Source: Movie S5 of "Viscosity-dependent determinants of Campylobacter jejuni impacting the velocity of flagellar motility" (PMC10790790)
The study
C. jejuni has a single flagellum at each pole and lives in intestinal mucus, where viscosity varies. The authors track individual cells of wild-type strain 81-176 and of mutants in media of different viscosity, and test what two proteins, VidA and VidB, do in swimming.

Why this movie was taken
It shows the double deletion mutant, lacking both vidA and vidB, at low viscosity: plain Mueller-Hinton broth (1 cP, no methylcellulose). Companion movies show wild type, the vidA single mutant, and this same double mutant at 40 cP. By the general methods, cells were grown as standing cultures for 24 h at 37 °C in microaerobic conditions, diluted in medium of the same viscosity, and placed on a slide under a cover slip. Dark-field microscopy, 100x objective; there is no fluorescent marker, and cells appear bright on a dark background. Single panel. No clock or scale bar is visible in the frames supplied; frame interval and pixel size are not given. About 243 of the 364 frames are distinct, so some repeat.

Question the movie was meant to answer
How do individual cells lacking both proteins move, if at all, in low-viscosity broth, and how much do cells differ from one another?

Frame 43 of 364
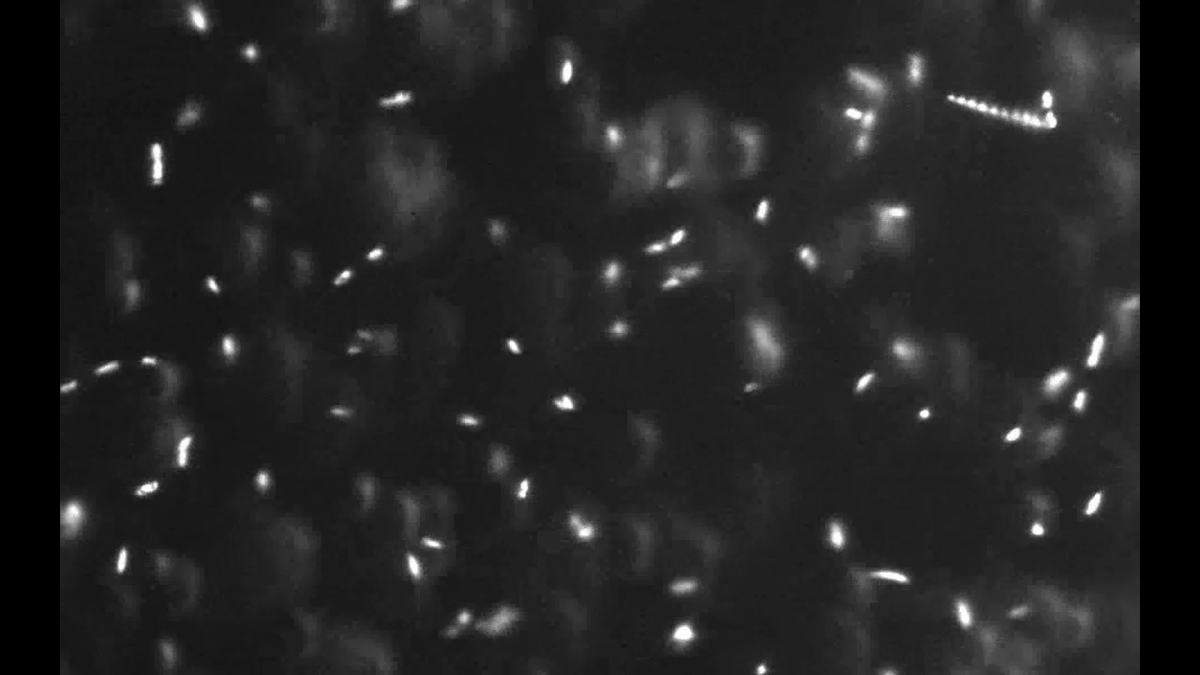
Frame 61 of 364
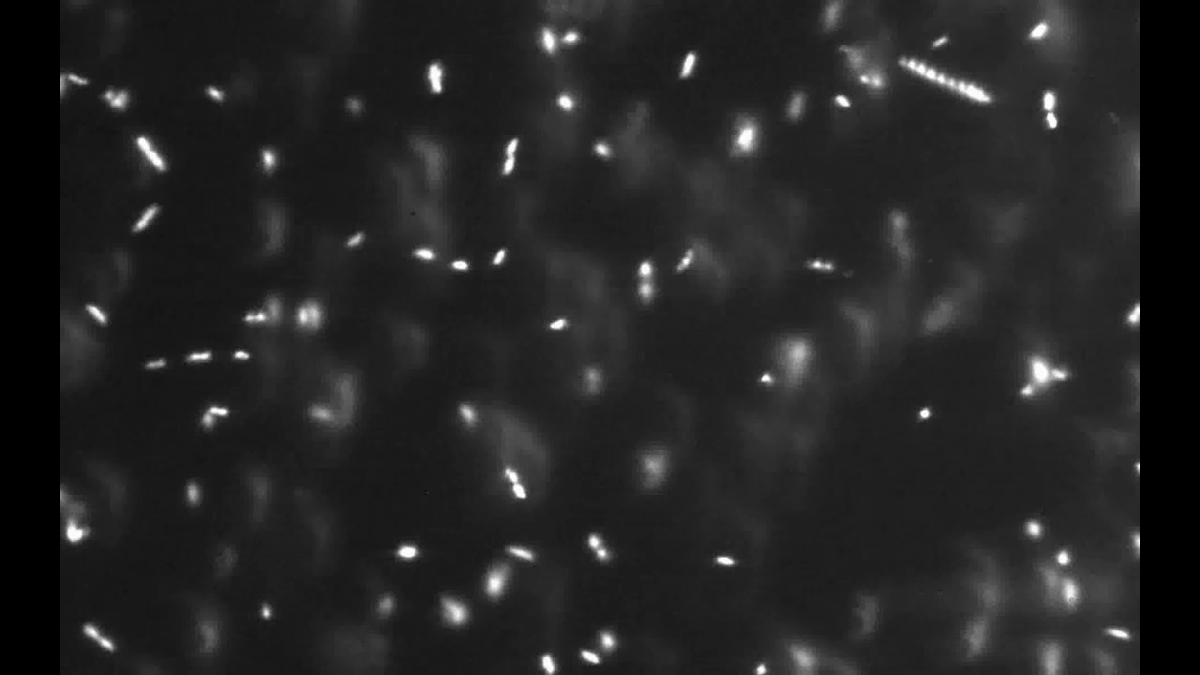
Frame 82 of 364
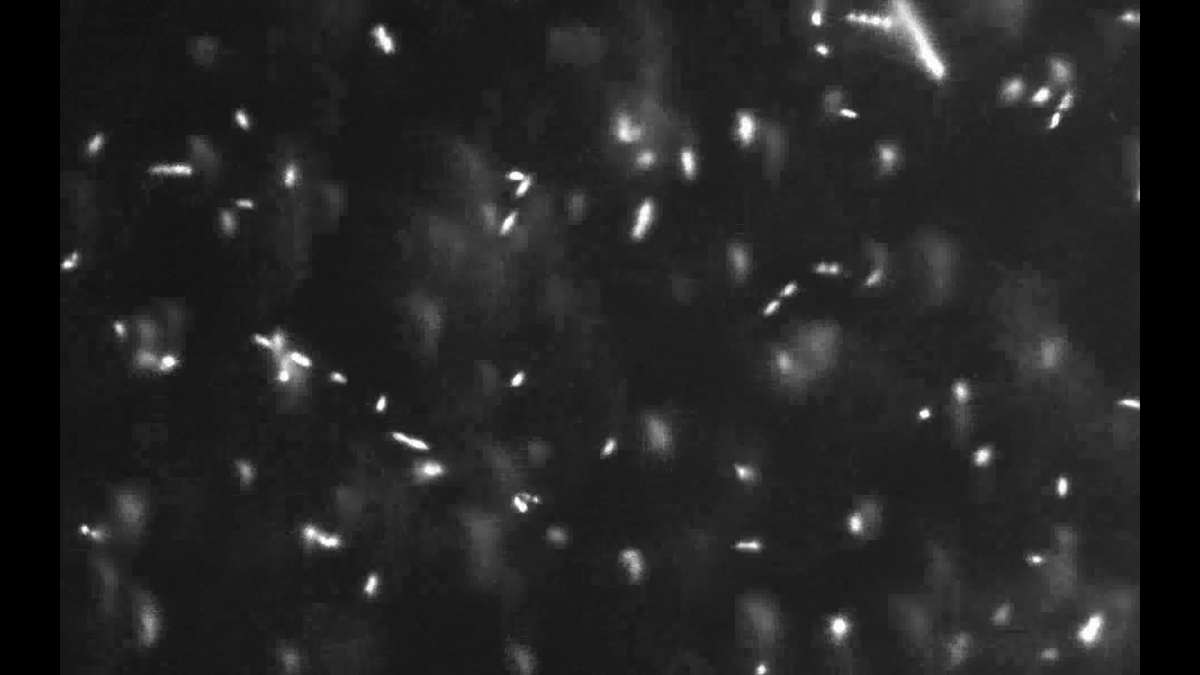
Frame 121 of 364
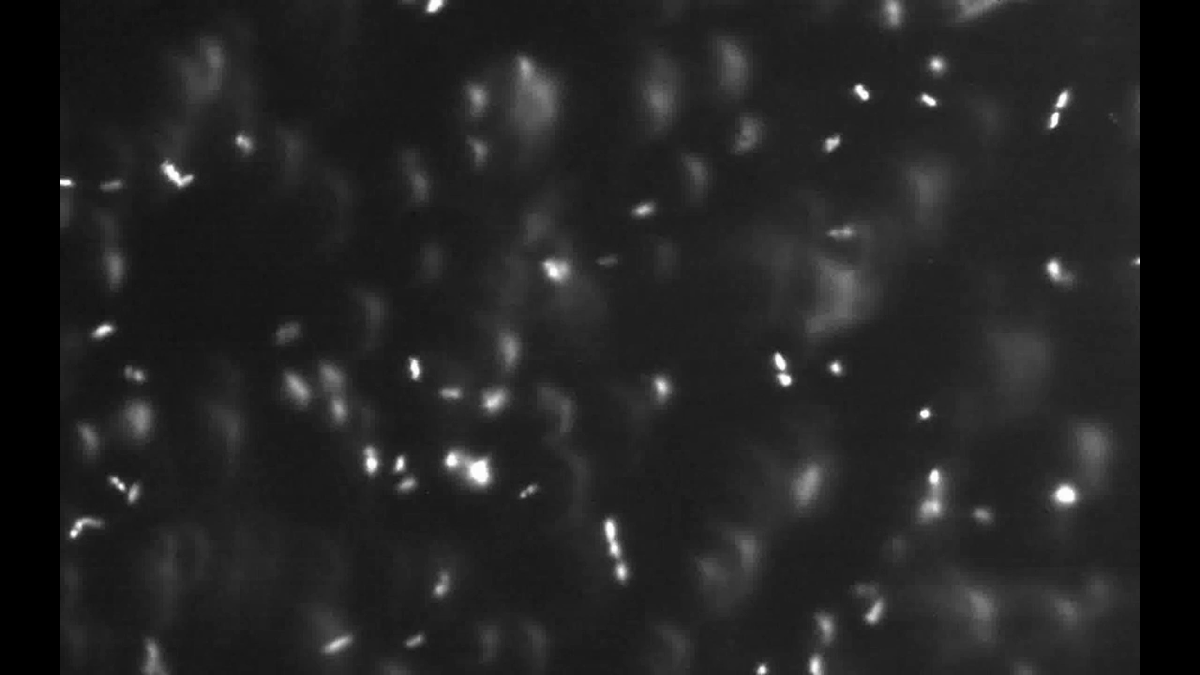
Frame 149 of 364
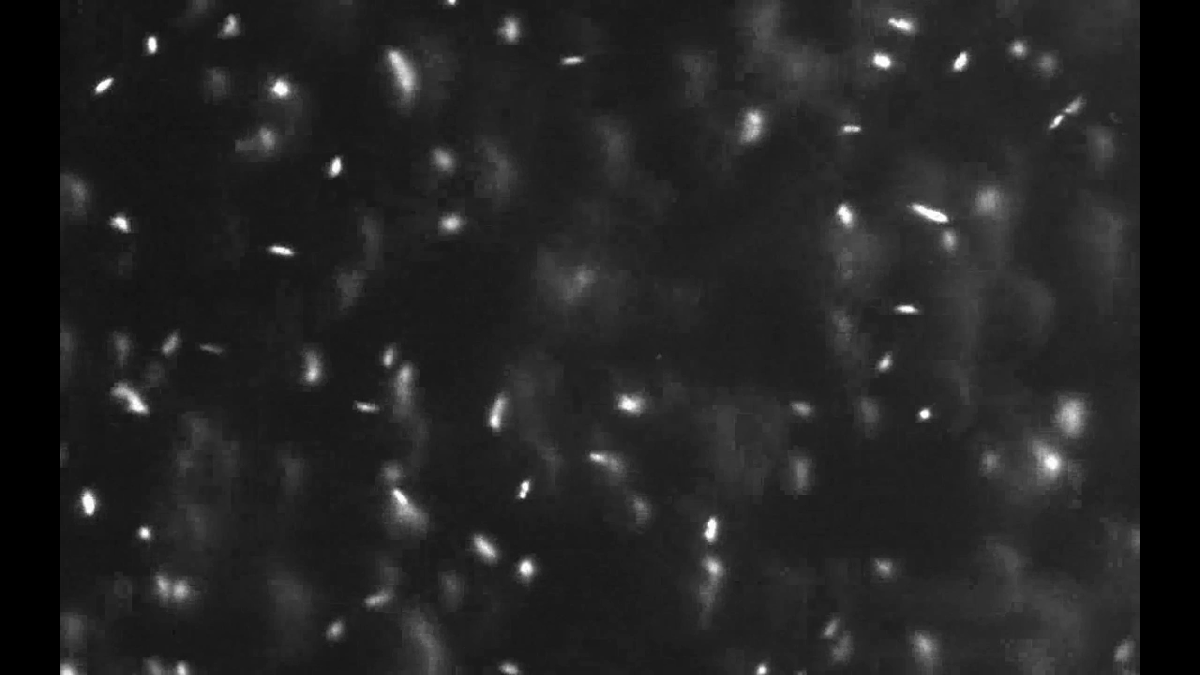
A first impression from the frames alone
Trains of separate rods keep a repeat distance that matches neither the helical pitch nor close end-to-end contact. Seen: each train travels with three short bright rods in line, separated by dark gaps about as long as a rod. The repeat looks much the same in the two trains, although they are hundreds of frames apart. By eye on the contact sheets it is about four times the bead spacing on the long beaded cell of frames 42-63, so the rods are not simply turns of a similar helix. Established: daughters held at an unfinished septum should nearly touch. Inference: the cells may be long undivided bodies with dim regions, chains with thin dark connections, or, more unusually, separate cells coupled pole to pole through entangled flagella, with the unseen filament filling the gap. The last would be a mode of collective swimming that the background does not describe.

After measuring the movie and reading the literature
Gut bacteria swim in gapped, possibly flagella-linked trains
In plain broth two three-rod trains of a Campylobacter mutant, and co-moving gapped pairs in the wild type, swim as units; the cells are probably joined by their flagella, as described in 2015 for another mutant, but no flagella can be seen here.

What joins these rods is untested: no flagellum or membrane is labelled, nothing was sheared, and no flagella-less strain was filmed. What can be said is that both named trains, 2 of 2, are real.

Campylobacter jejuni carries a flagellum at each pole. In this film of the vidA vidB mutant, two rows of three bright rods swim with gaps of about a rod length. With repeated frames dropped, train 1 held centre spacings near 43 and 43 pixels in two separate windows, and train 2 held about 45 and 54. Spacing is steady in a train but not one value for all.

A long beaded cell has beads mostly 11-12 pixels apart and stays bright between them; train gaps are nearly at background. In train 1 each rod kept its own length, the middle one longest. Glints of a single rotating helix should not look like this. Separate bodies would, but so might one long cell with empty or dim stretches. The angle at the middle rod changed sign, which flexible joints or a rigid curved body that turns would both give. Light in the gaps slightly exceeds that beyond free ends, though for train 2 barely more than two halos added. So the gap evidence favours no thick body and does not identify a link.

The effect is not special to the mutant. Tracking found 7 co-moving links here against 0 in a reversed-path control, at least two of the 7 being joints of train 1, and 26 against 3 in wild type at 1 cP. The VidB film gave 5, with shorter gaps. Both 40 cP films gave none. Yet static collinear pairs per 100 rods are equal for the mutant at 1 and 40 cP (3.1 and 3.2), which goes against any claim about viscosity.

I favour flagellar coupling, at about 60%. The gap is near 2 micrometres on an inferred scale, filaments average 3-4, and the paper's Fig 2B shows a wild-type filament crossing a similar gap between two cells, though drying could do that. An undivided cell or thin envelope bridge remains at about 30%.

The source text and figures I read treat this film only as velocity data. The phenomenon itself has a close precedent: a cj1387c mutant of strain 11168 swims in flagella-linked trains. What may be left is its occurrence in 81-176 without that mutation. Labelled flagellin and membrane in the same trains, or a flagella-less strain, would decide.

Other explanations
(1) One undivided or filamentous cell with dim, empty or plasmolysed stretches, or cells on a thin envelope bridge: about 30%. For: stationary-phase filamentation (PMC4485223, abstract only); rigid spacing and sign-changing angle in train 1; faint gap excess. Against: the one long cell measured is bright throughout. Not excluded. (2) Dark-field glints of one helical body: about 3%; wrong pitch, rods keep unequal lengths, no sliding seen. (3) Chance followers or flow: about 7%. Against: 7 links v 0 in the reversed-path control in the main film, 26 v 3 in wild type. For: the control is lenient because it also destroys curved paths, and it was not rerun with the faster linking.

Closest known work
Nearest, opened: PMC4519771, cj1387c mutant of NCTC 11168 forms trains of up to four cells joined by flagella; two- and three-cell trains swim; needs flaAB, not rotation. Same: species, train size, motility. Differs: there flagella were stained and the train form was credited to the mutation; here 81-176, vidA vidB and gapped pairs in wild type, link unseen. Opened by keyword: PMC12445086, same laboratory, filaments average 3-4 um and drive autoagglutination; no swimming trains in passages read. Not opened, abstracts in a check: PMC4485223 (filamentation in broth), PMC6767375 (unseparated aflagellate chains in amiA mutants). Left as new: at most the occurrence in 81-176 without a cj1387c mutation.

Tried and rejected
Shared fixed repeat: rejected (pair range 35-52 px main, 29-56 wild type). Mutant-specific effect: rejected, wild type has it. Helical glints: disfavoured. Viscosity dependence: not supported; static enrichment 4.7 wild type 1 cP, 2.5 main, 1.5 both VidB overexpression (1 pair) and double mutant 40 cP, 1.0 wild type 40 cP, 0 vidA, but per-100-rod counts are equal for the mutant at 1 and 40 cP. Faster linking: 15 links in main, 0 in both 40 cP films with 370 and 314 moving tracks; broken tracks could hide pairs, and no control was run for the 15. Counts are links, not independent trains: at least 2 of the 7 main links (frames 85-119 and 85-112) are the two joints of train 1. The wild-type and VidB films have no repeated frames and the others do, so link rates are not comparable across files. Flexible joints: withdrawn, turning of a curved body fits too. Failed runs: checks.

